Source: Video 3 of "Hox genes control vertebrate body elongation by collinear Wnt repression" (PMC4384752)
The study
The authors introduce DNA constructs by electroporation into paraxial mesoderm precursors of chicken embryos cultured outside the egg, and use time-lapse imaging to ask whether posterior Hox genes affect how cells enter the presomitic mesoderm (PSM) and how the body axis elongates.

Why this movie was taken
It is a control that illustrates the electroporation method. The electroporation was aimed at PSM progenitors in the epiblast of the anterior primitive streak. The construct is control H2B-Venus, with no Hox gene; it marks nuclei of electroporated cells (green). Bright-field is shown in purple. Single panel, ventral view, anterior up, filmed from stage 6 HH onwards. Wide-field microscope, 10× objective; focal planes were collapsed, fields merged and images registered to the embryo centre. One frame every 6 min; the printed clock (h:min) runs from 00:00 to 15:54. No scale bar.

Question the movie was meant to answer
Where are the electroporated cells at the start, and where are labelled cells found over time as the embryo develops?

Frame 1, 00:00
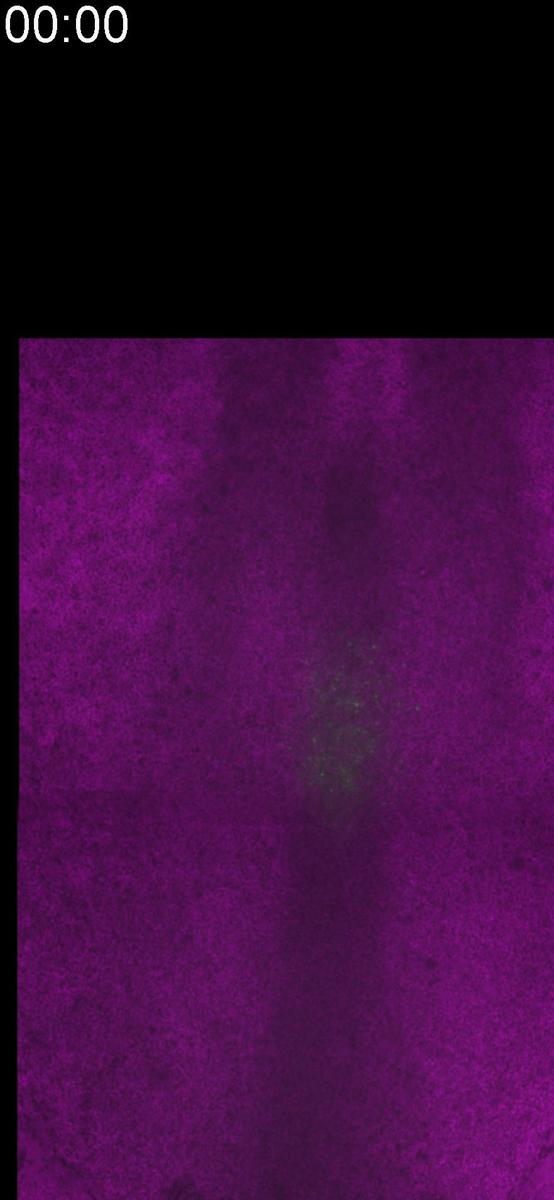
The chicken embryo is late in gastrulation, at about the stage when the head fold forms, and is seen from its ventral side. Its primitive streak appears as the dense midline band running posteriorly, where thicker tissue blocks more light. From other work, epiblast cells converge on the streak, undergo epithelial-to-mesenchymal transition and ingress. Their position along the streak biases their fate: the node yields mainly notochord, the anterior streak paraxial mesoderm, and more posterior levels lateral and extraembryonic mesoderm. The anterior streak also retains progenitors that keep feeding the PSM as the node and streak regress and the axis lengthens behind them.

H2B-Venus binds chromatin, so it marks the nuclei of electroporated cells and their descendants, diluting as they divide. With no Hox gene added, this control tests where normal PSM precursors go and whether the electroporation hit them.

At the start, the labelled cells form one compact midline patch over the anterior end of the dense streak, with only a few nuclei just lateral to it and no labelled bands alongside the axis. That fits targeting of PSM progenitors, most of which have probably not yet dispersed. The nuclei are faint, probably because Venus is still accumulating. This collapsed view cannot show whether any have already ingressed beneath the epiblast.

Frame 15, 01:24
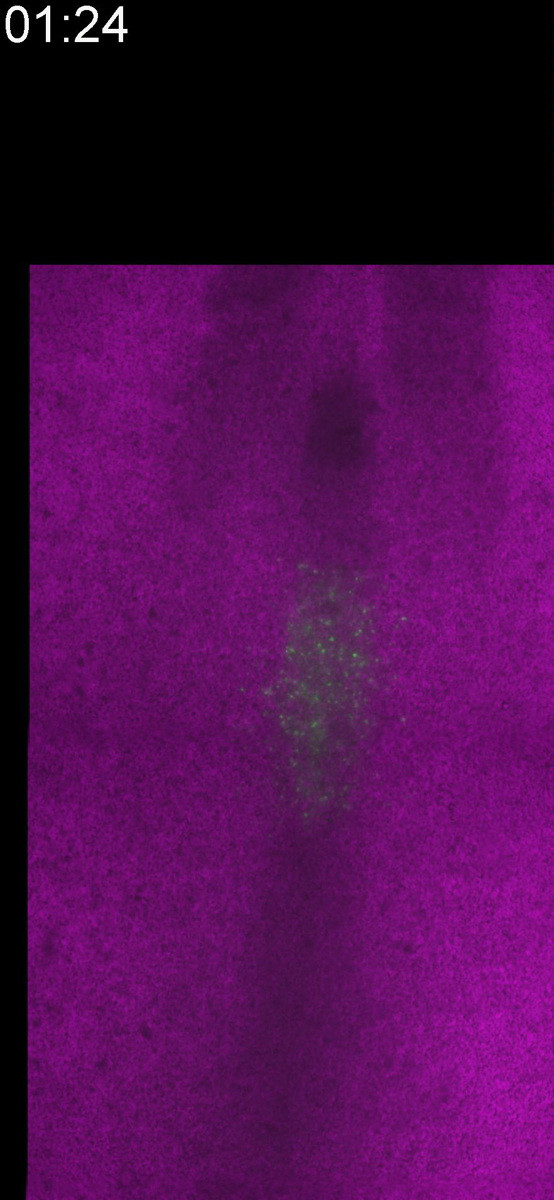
The labelled population begins to stretch along the axis as its nuclei become easier to see. The brightening probably reflects H2B-Venus maturing and accumulating on chromatin. The patch lengthens gradually by about a third, with little widening. Its anterior edge keeps nearly the same distance from the dense midline spot ahead of it, probably Hensen's node, while its posterior edge moves away from that spot together with the front of the dense streak. This fits early axial extension: midline tissue elongates as the streak recedes, and convergence, cell rearrangement and division may all contribute. Some of the apparent lengthening could come from faint edge cells becoming detectable.

Isolated nuclei now lie on both sides of the patch. They may be the first cells leaving the streak after ingression, but most labelled cells remain at the midline and no paired PSM bands have formed. Lateral dispersal has therefore barely begun.

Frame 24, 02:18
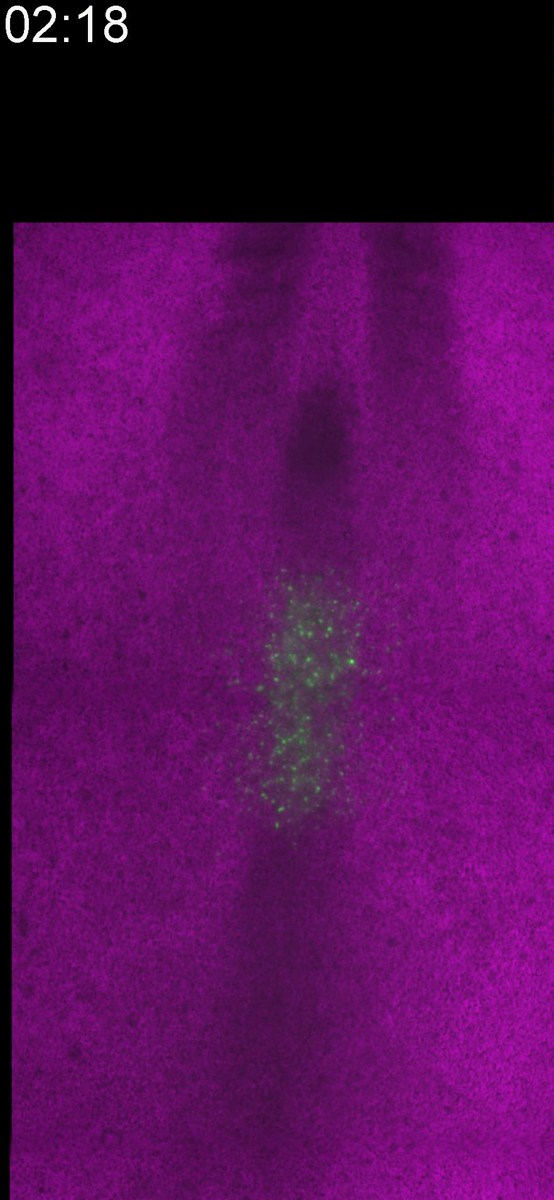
The labelled precursors now begin to spread out of the midline. More faint nuclei appear on both sides of the patch, especially beside its posterior half, and they become noticeable mainly late in the interval. These are probably cells that have ingressed and begun migrating laterally as mesenchyme, although rising H2B-Venus could also reveal cells that were already there. Most labelled cells still form the midline column, and no continuous PSM bands have formed.

The column itself barely lengthens now, so its earlier stretching has slowed. The dense spot, patch and front of the streak shift posteriorly together relative to the imaged field, which fits node and streak regression, though drift of the whole embryo could contribute.

Further anterior, the paired dense bands draw gradually toward the midline and narrow, as expected for converging axial tissue; neural folds and paraxial mesoderm may overlap there. Faint transverse stripes in one band may be early somite boundaries. No labelled nuclei lie at that level, so any tissue segmenting there was probably laid down by earlier, unlabelled precursors.

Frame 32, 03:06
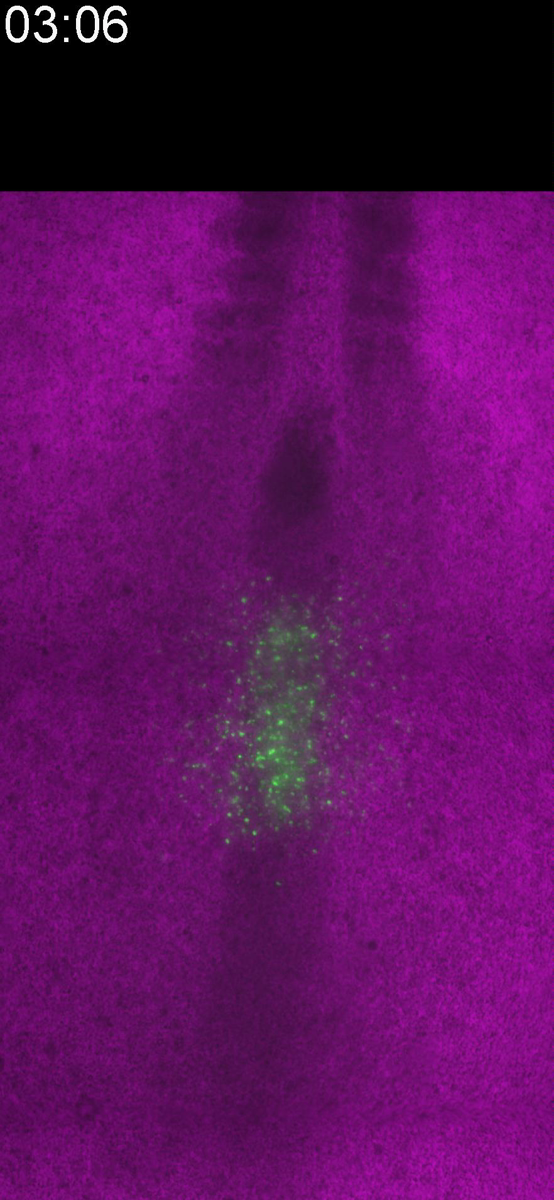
The labelled precursors are now clearly leaving the midline on both sides. Nuclei form a loose halo along nearly the whole column and reach farthest out beside its posterior half. They spread gradually, most obviously in the second half of the interval, while the column stays about the same length and narrows slightly. This strengthens the reading that ingressed cells are migrating laterally as mesenchyme into the future PSM, although H2B-Venus still accumulating in dim cells could exaggerate their number. The persistent column probably contains progenitors still in the epiblast or streak, but this collapsed view cannot separate the layers.

Anterior to the dense spot, the paired bands now show scalloped blocks separated by paler clefts on both sides, which makes the earlier suggestion of somite boundaries much firmer. The bands also keep narrowing and drawing together, consistent with continued convergence. Labelled cells are still absent from these blocks, so the embryo is segmenting older mesoderm while the labelled precursors are only starting to enter paraxial territory behind it.

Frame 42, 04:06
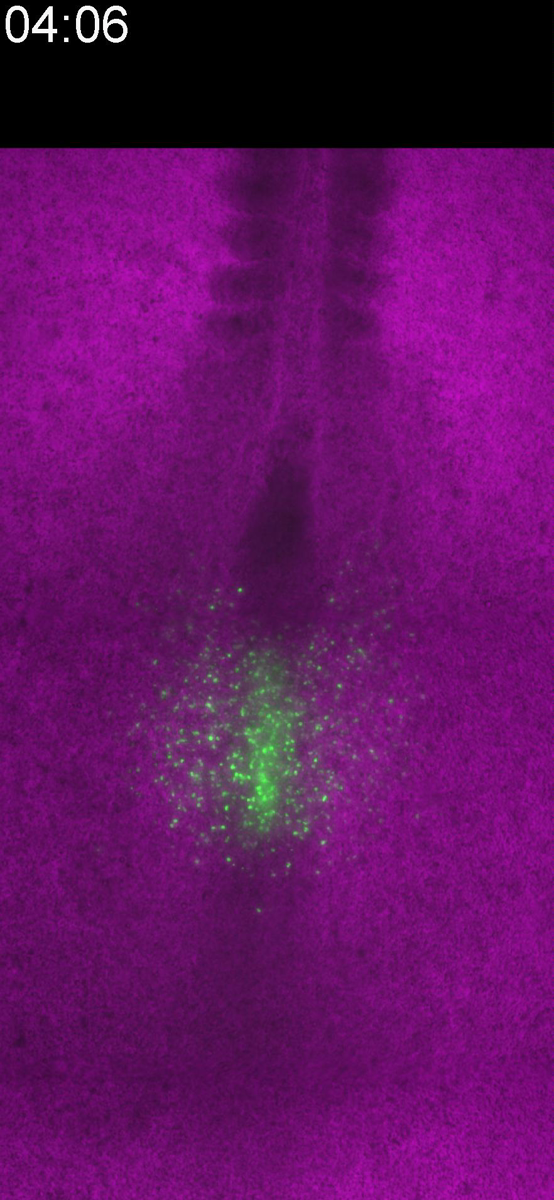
The labelled precursors are now leaving the streak in large numbers. The nuclei detectable on the flanks nearly double and their halo widens steadily on both sides, while the midline column narrows and shortens, mainly from its anterior end. Loss from the column as the flanks fill makes cell export a better explanation than rising H2B-Venus alone, although brightening probably still adds to the count. The remaining column is bright and probably includes progenitors still resident in the streak.

The most anterior lateral nuclei now flank the posterior part of the dense midline tissue. The probable node moves away from the segmented blocks and gains on the rear of the column, but its gap to the column's front stays at about two somite lengths, because that front empties as the node advances. The most anterior flank cells may therefore be left behind by node regression as much as migrating forward. In slightly older chick embryos, cells leaving the anterior streak show little lateral migration of their own and seem to be displaced by the regressing node [PMC2435575].

Further anterior, a fourth pair of blocks, counted from the most anterior in view, separates as its posterior border sharpens, and the older clefts deepen, consistent with somite epithelialization. The gap between this pair and the node lengthens, showing axial extension. The labelled cells remain well posterior, in probable early PSM.

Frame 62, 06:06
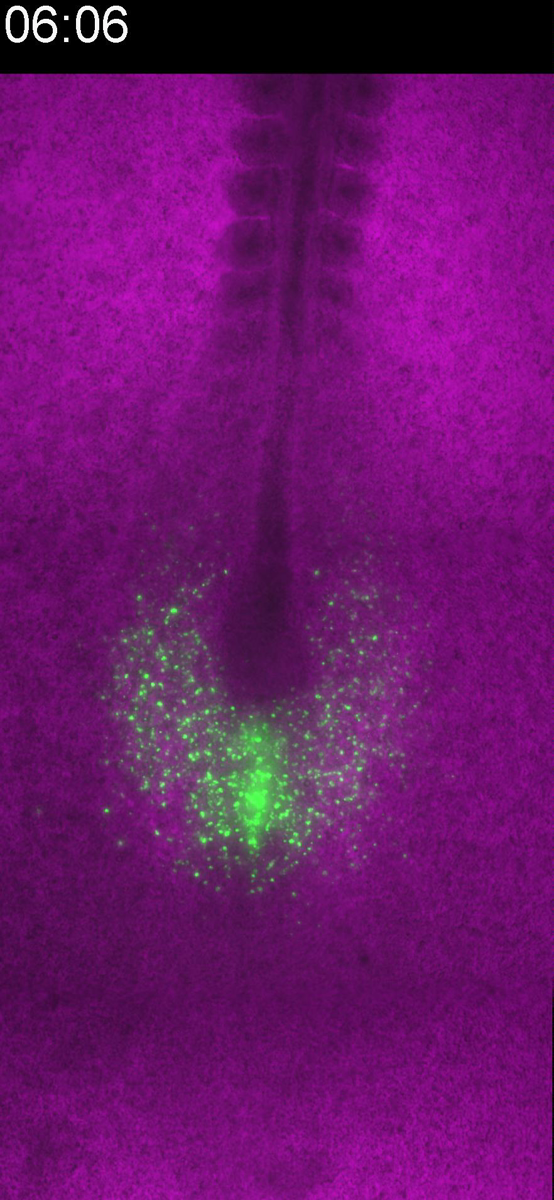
The labelled cells now build paired bands on both sides of the node, while the progenitor zone recedes posteriorly. The scattered halo gradually becomes a horseshoe, its two arms of mesenchymal nuclei joined by a bright midline patch. This arrangement fits early posterior PSM fed from the streak. The midline column shortens further, mostly from its anterior end. The densest point of the probable node stays about two somite lengths ahead of the column's receding front, while the dense tissue just behind it lengthens and fills the space between them. In other work on chick embryos, expanding PSM squeezes the axial tissues backward, which pushes midline progenitors sideways into the PSM [PMC11466625]; a similar push could contribute here. The halo widens only slightly, and its leading cells get no closer to the somites already present, so regression of the node past them probably contributes more than forward migration. The labelled cells largely avoid the node and the midline cord behind its wake, supporting paraxial rather than notochord targeting.

A fifth somite pair becomes distinct, and a sixth is perhaps beginning. The somite rows draw closer while the midline between them darkens, probably through neural fold elevation, with notochord contributing. The lengthening gap to the node confirms axial extension; the segmenting tissue still contains no label.

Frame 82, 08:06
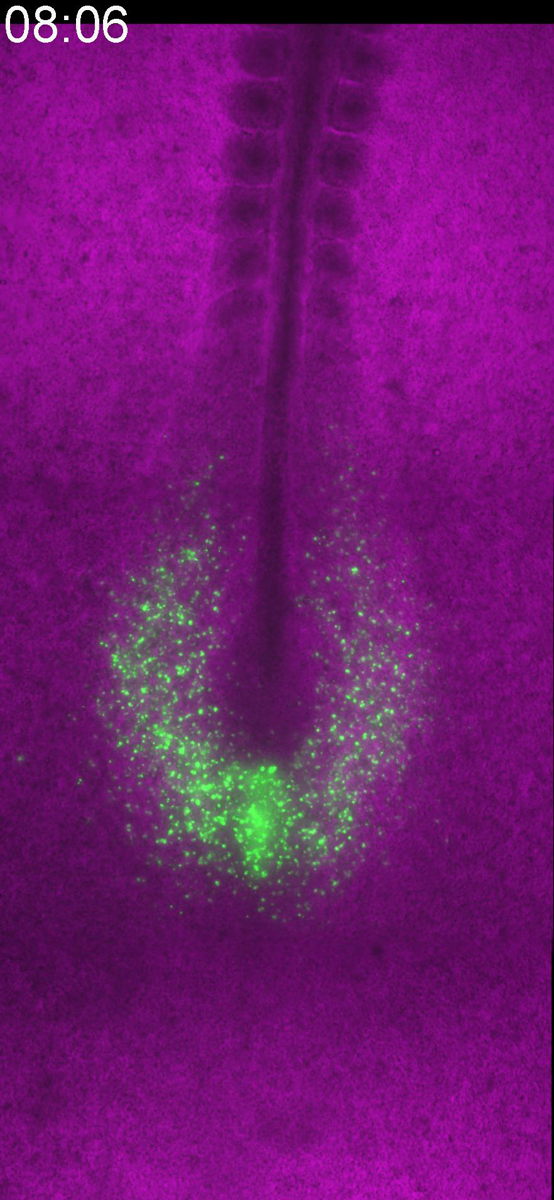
The labelled precursors now form two elongating PSM arms, still joined behind the node by a bright midline patch. The horseshoe lengthens by roughly a quarter along the axis while its overall width barely changes, so lateral dispersal has largely given way to axial elongation. The anterior ends of the arms narrow and draw in beside the midline cord, probably by convergence, with the cells left behind as the node regresses.

The node advances posteriorly faster than the far end of the patch, shortening it slightly. The patch stays bright while the arms grow denser, so it probably retains dividing progenitors as it exports cells, although further Venus accumulation could help.

The sixth somite pair becomes clearly separate and a seventh emerges behind it, while the most anterior pair leaves the imaged field. The gap between existing somites and the node widens steadily, and the midline cord lengthens within it. The leading labelled cells do not gain on the somites already present; they keep or slightly increase their distance, so they are travelling with the tissue. The segmentation front is what approaches them, by adding new pairs, and the label remains confined to unsegmented tissue.

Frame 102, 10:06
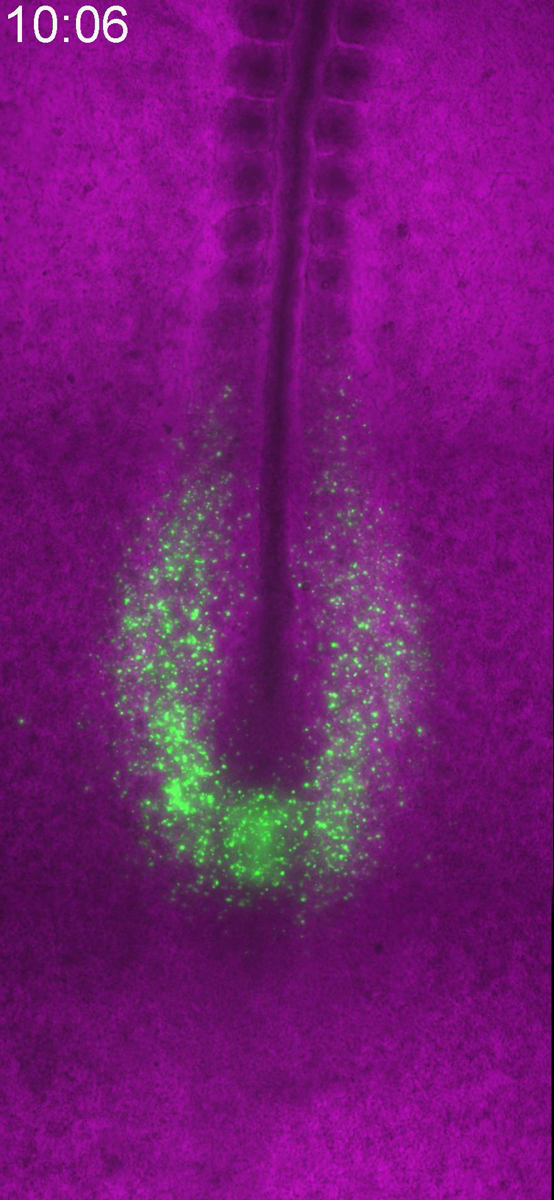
The labelled PSM arms are elongating while the progenitor patch behind the node loses its brightest core. The horseshoe lengthens by roughly a seventh and narrows slightly, and its flanks straighten. Next to the patch, nuclei on one side gather gradually into a dense band along the base of that arm, while the other arm stays sparser. Continued export into the PSM, with converging flanks, would explain this. The patch's dimming could also reflect H2B-Venus dilution through division or cells lying out of focus. Its persistence suggests that some progenitors are retained, and the side-to-side difference probably reflects uneven electroporation.

The dense tissue around the node continues to press posteriorly against the patch as the midline cord lengthens. The eighth somite pair is now clearly bounded and a ninth is starting, while another of the oldest pairs has left the imaged field. The sparse leading nuclei have not caught up with the older somites, whose distance from them grows as the PSM extends. They now probably lie in anterior PSM, just behind the forming ninth pair, because the segmentation front has moved back toward them.

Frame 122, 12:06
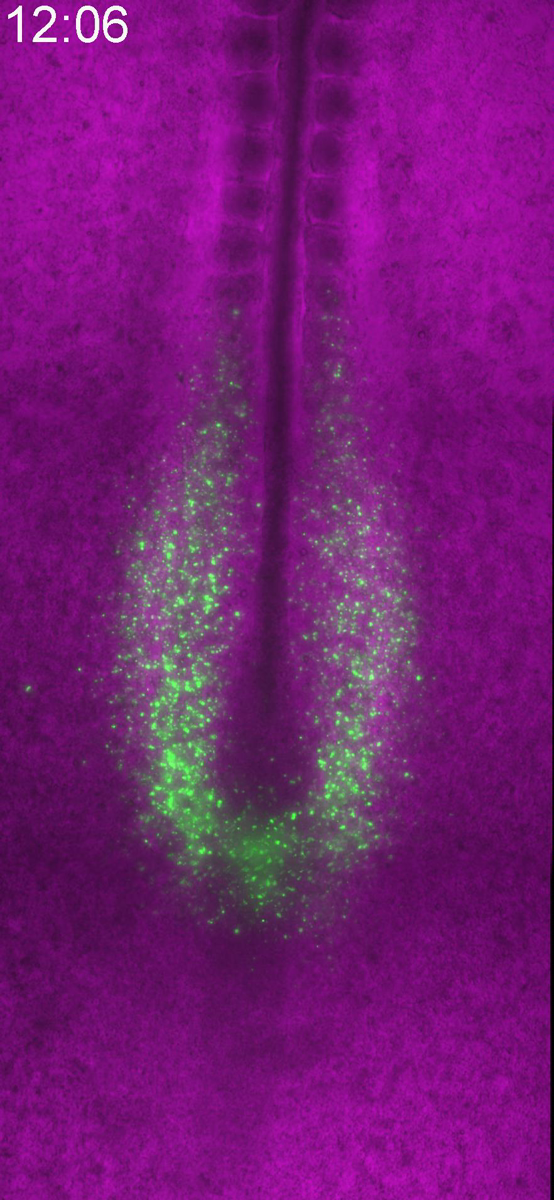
The PSM keeps lengthening and its oldest labelled cells now meet the segmentation front, while the progenitor patch is depleted. The patch dims and thins steadily as nuclei fill the bases of both arms, which favours export as a main cause, though H2B-Venus dilution or cells lying out of focus could add to it. The patch still bridges the arms, so some progenitors probably remain.

The horseshoe again lengthens by about a sixth with a slight narrowing. The dense band in one arm first clumps, then loosens and spreads along the axis, as expected if mesenchymal cells mix while the tissue extends. The other arm fills in, softening the earlier asymmetry.

The ninth somite pair becomes bounded and a tenth is emerging behind it. A bright leading cluster keeps an almost constant distance from an older somite boundary throughout the interval, so it is carried with the tissue while segmentation sweeps posteriorly to it. Labelled nuclei now reach the posterior edge of the emerging tenth pair on one side and lie within it on the other. The first labelled cells are probably about to be incorporated into somites, as normal PSM should be.

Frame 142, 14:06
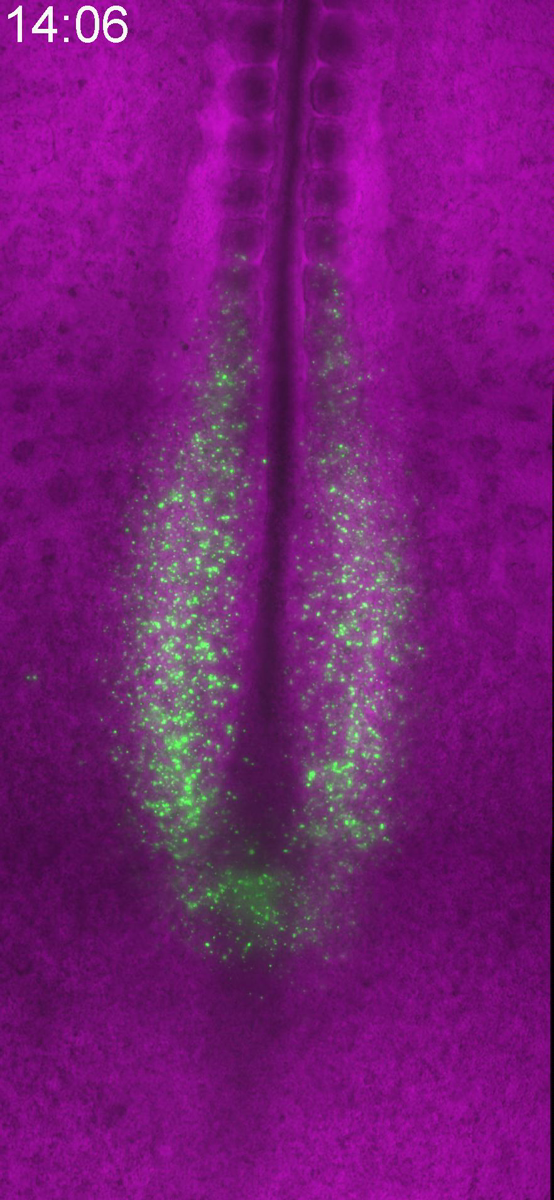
The axis keeps extending, and the oldest labelled cells now lie in segmented paraxial mesoderm. The tenth somite pair becomes clearly bounded and an eleventh takes shape behind it, so segments are forming about every 90 minutes, as expected for chick somites beyond the fifth [PMC11025740]. On one side the leading Venus-positive nuclei sit at the cleft between the tenth and eleventh pairs; on the other, a few faint ones lie within the tenth, and more fill the eleventh. They are probably being incorporated into somites, although the collapsed view cannot prove which layer they occupy. So control precursors apparently complete the route from streak to PSM to segmentation front.

The horseshoe lengthens by about an eighth, somewhat less than in the previous interval, and narrows very slightly. The node and progenitor patch recede gradually together, while the dense bases of the arms lag behind, leaving a thinner labelled zone between arms and patch. Fewer bright nuclei are probably entering the PSM now, as the labelled progenitor pool is depleted or its H2B-Venus is diluted by division. The patch persists as a diffuse glow with few sharp nuclei, which could mean that the remaining progenitors lie deeper from this ventral side, perhaps in the epiblast.

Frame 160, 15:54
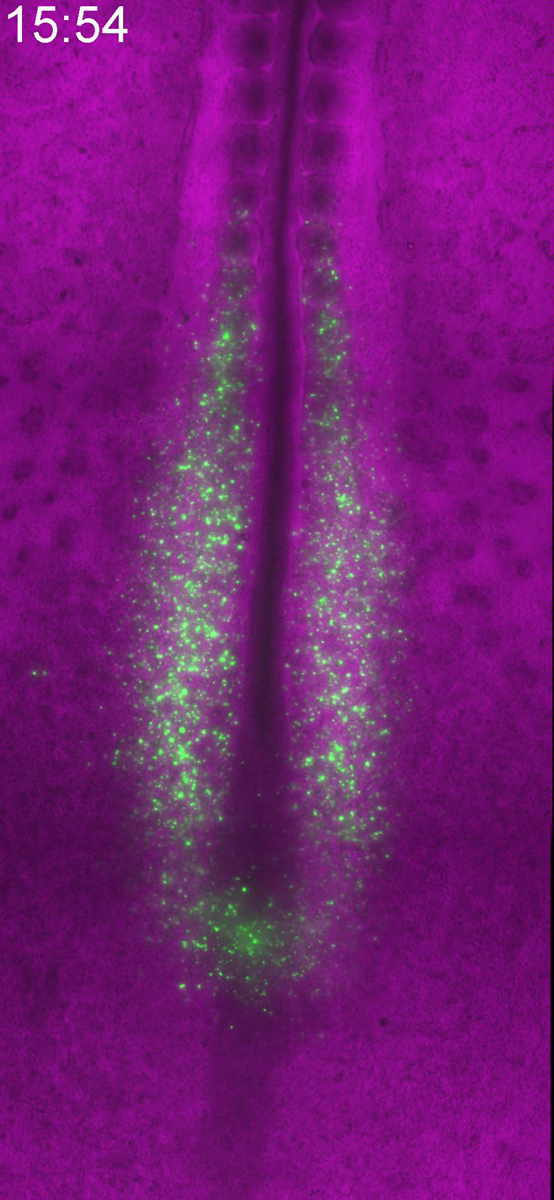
The axis keeps lengthening by posterior growth while control-labelled cells mature into somites at its anterior end. The labelled domain stretches steadily by about another tenth and narrows slightly: its tips move away from the node with the somites, while the node and patch recede. The eleventh pair, carrying Venus-positive nuclei near its borders, is now clearly bounded. The twelfth, with more labelled cells, has separated behind it, and a thirteenth may be starting. The leading cluster has stayed at the boundary between the tenth and eleventh pairs as the tissue moved, which strengthens the case for incorporation into somites.

The dense arm bases loosen and neighbouring nuclei shuffle without keeping fixed patterns, fitting mesenchymal mixing. Relative to their neighbours, nuclei in the posterior PSM wander roughly twice as far as those in the anterior PSM, although crowding makes posterior cells harder to follow. Other work proposes that random cell motility or matrix swelling downstream of FGF expands the posterior PSM and drives elongation [PMC11466625]. The zone joining arms to patch grows longer but stays sparse. The patch keeps its glow and some sharp nuclei, so labelled progenitors probably persist.

Overall, one midline patch has supplied paired PSM and the newest somites, while the axial cord stays largely unlabelled, as expected for targeted PSM progenitors.

